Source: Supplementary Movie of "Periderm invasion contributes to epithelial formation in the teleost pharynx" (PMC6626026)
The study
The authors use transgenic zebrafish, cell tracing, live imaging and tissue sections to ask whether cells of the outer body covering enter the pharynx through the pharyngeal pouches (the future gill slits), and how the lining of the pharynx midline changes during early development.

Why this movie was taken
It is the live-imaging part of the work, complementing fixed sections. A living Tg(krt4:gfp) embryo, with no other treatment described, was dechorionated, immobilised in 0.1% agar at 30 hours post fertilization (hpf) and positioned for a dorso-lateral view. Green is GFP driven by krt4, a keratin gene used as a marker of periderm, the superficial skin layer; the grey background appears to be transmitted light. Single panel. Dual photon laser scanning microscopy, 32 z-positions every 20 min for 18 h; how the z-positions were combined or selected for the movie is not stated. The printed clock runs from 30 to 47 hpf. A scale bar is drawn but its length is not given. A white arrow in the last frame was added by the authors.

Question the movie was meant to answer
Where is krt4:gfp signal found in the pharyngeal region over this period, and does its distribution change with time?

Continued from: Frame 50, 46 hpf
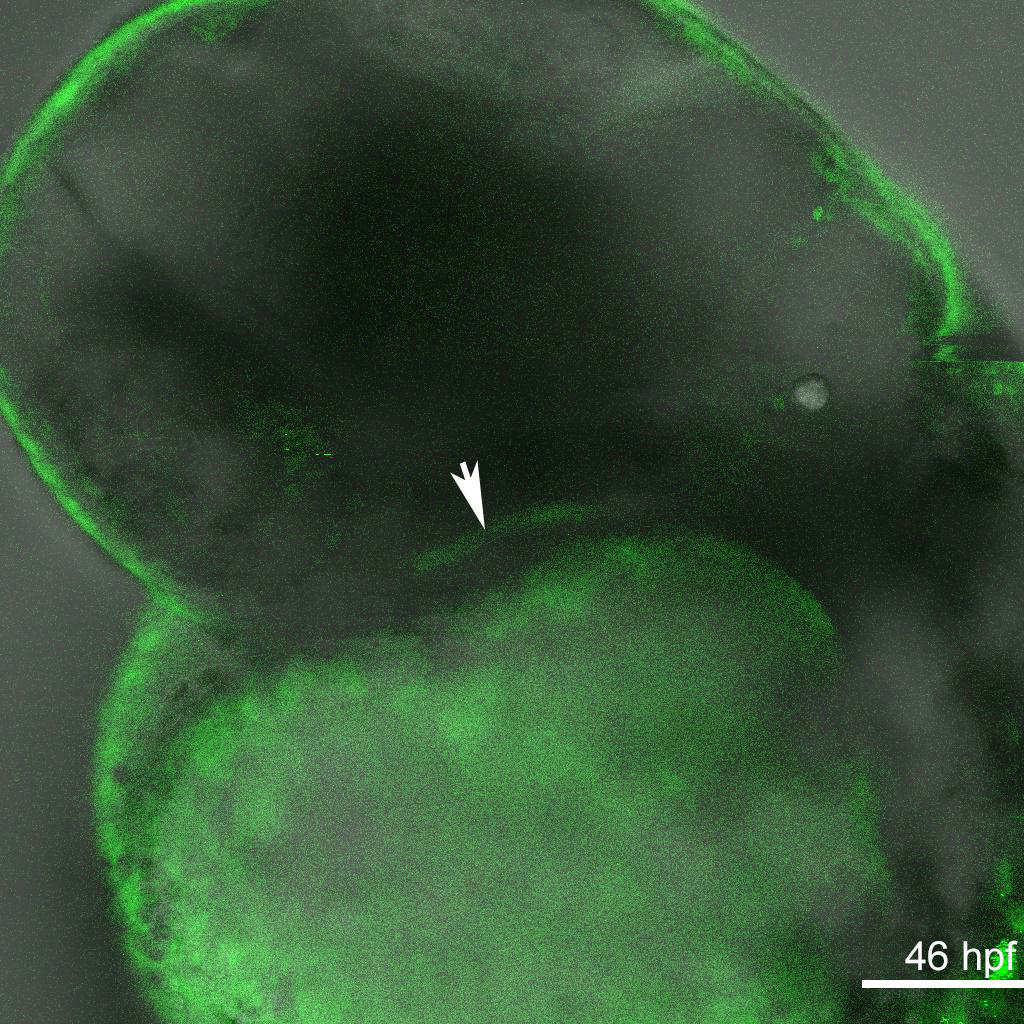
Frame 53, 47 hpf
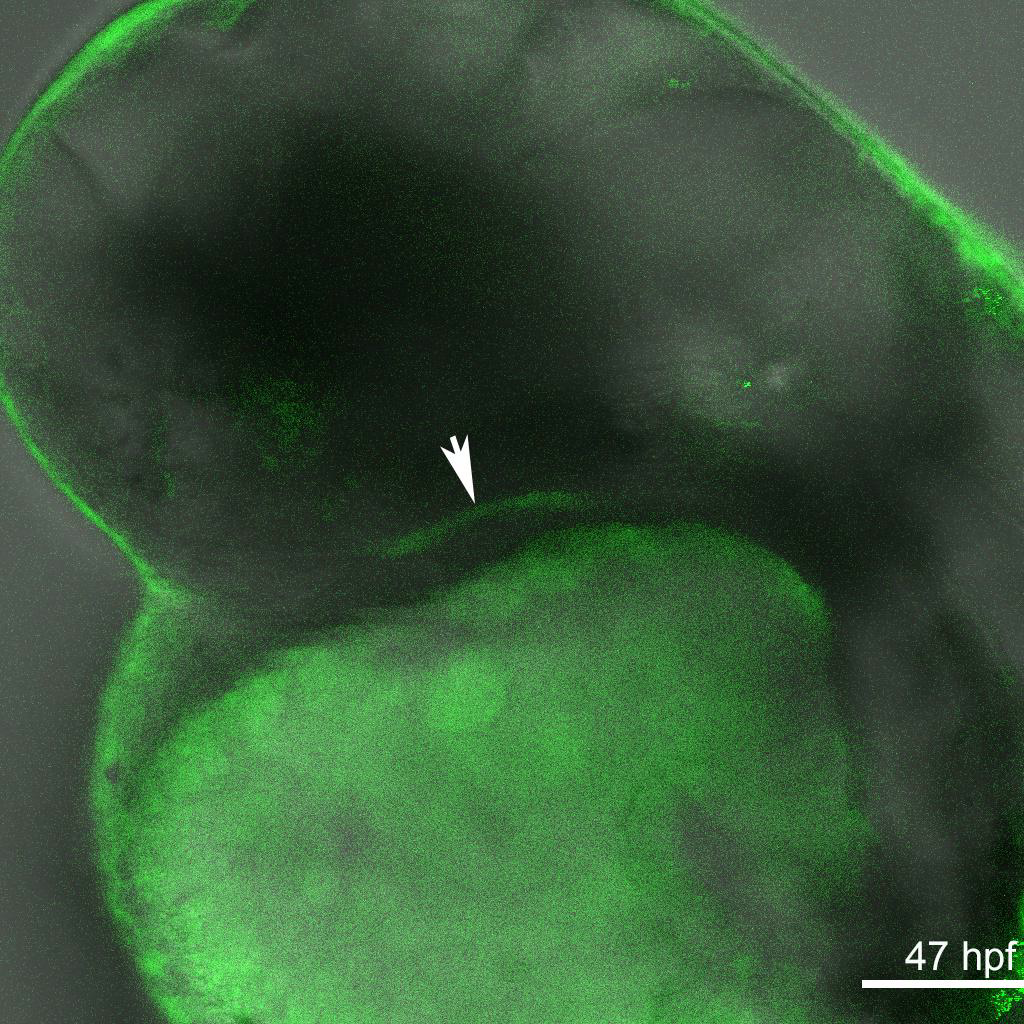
The krt4-positive layer ends the movie as a thin, nearly unbroken line arching over the yolk, about a fifth longer than at 46 hpf, with its front end nearer the mouth and its rear end about where it was. It first breaks up and blurs, then recovers, while the otolith loses focus and the head shifts, so a changed section through the embryo probably explains much of this last gain. In the blurred view a separate labelled patch, about as bright as the line, lies farther back just above the yolk; it is weak or absent in the next views. It may be another part of the labelled lining, or a pouch, at a different depth, though a cap of yolk-surface signal is possible.

The granular signal behind the ear returns strongly and then largely leaves view, so its apparent loss at 46 hpf was indeed not biological.

Over the whole movie, the pharyngeal region goes from no distinct krt4 signal to a persistent, sheet-like layer separate from the yolk, probably part of the pharynx lining near its midline. This fits periderm-like cells spreading inward through pouches, but no labelled cell is seen crossing from the surface, and the only signal between layer and covering was the isolated streak at 44 hpf. Local krt4 activation in endoderm remains possible; cell tracing would be needed to decide.

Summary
The zebrafish embryo is covered by periderm, a flat krt4-expressing epithelium over a basal layer that may share some reporter signal, while the pharynx beneath the head is lined by endoderm that, in zebrafish generally, pouches outward to meet the surface ectoderm. At 30 hpf, the covering carries the distinct reporter signal as a rim around the head and into the head-yolk fold, and the pharyngeal region shows no labelled structure. A bare smudge above the yolk at 32 hpf becomes a weak, recurring krt4-positive patch from about 33 hpf and is clear by 34 hpf. By 37–39 hpf it is a streak separated from the yolk, probably a flat epithelium seen edge-on. The labelled layer then persists, becoming more continuous by 44 hpf and a longer arch by 47 hpf, with its front end nearer the mouth. Its clarity varied as the embryo shifted, so some apparent growth may come from altered sectioning. Periderm stayed continuous throughout. Labelled cells therefore probably came to occupy more of the pharynx lining, by inward movement, local krt4 activation, or both.

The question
The movie answers this partly. It shows krt4:gfp at the surface throughout, and inside the pharyngeal region from about 33 hpf, as a layer near the probable pharynx midline. Its distribution does change: no internal structure at 30 hpf, a weak patch at 33–34 hpf, a streak by 37–39 hpf, and a more continuous, longer line at 44 and 47 hpf. Appearance and persistence are clear; the rate and direction of spread are not, because imaged depth shifted. The cells' origin is not shown: no pouch is resolved, no labelled cell is seen crossing, and no complete bridge links periderm to the layer. Entry through pouches fits. Another krt4 reporter was found only in the two skin layers (PMC6778804), which leans toward skin origin, but krt4 also marks the oral lining by four days (PMC7774891), so endodermal krt4 activation is not excluded.

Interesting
The labelled layer appears internally, and at 47 hpf its front end still shows no link to the covering near the mouth. This could mean that labelling starts in the middle pharynx rather than spreading back from the mouth. Yet one shifted view at 44 hpf shows a faint streak between the layer and the head-yolk fold, and another at 46 hpf a patch behind the layer, so labelled tissue may continue at other depths. Confidence in a middle start is low to moderate. Photoconverting periderm beside single pouches, or endoderm in other embryos, then imaging full stacks would test it.

The layer reads as one line rather than two facing ones. The lumen may still be closed, or only one wall may be labelled. Confidence is low at this resolution. Sections stained for GFP, an endodermal marker and apical junctions would distinguish these.

From about 37 hpf the covering stands off the yolk below the head-yolk fold, and the dark space widens to 47 hpf. This probably reflects pericardial growth, yolk shrinkage or both, though mild swelling from mounting is possible. Confidence is fairly high for the space, low for its cause. Unmounted siblings and a cardiac reporter would test it.

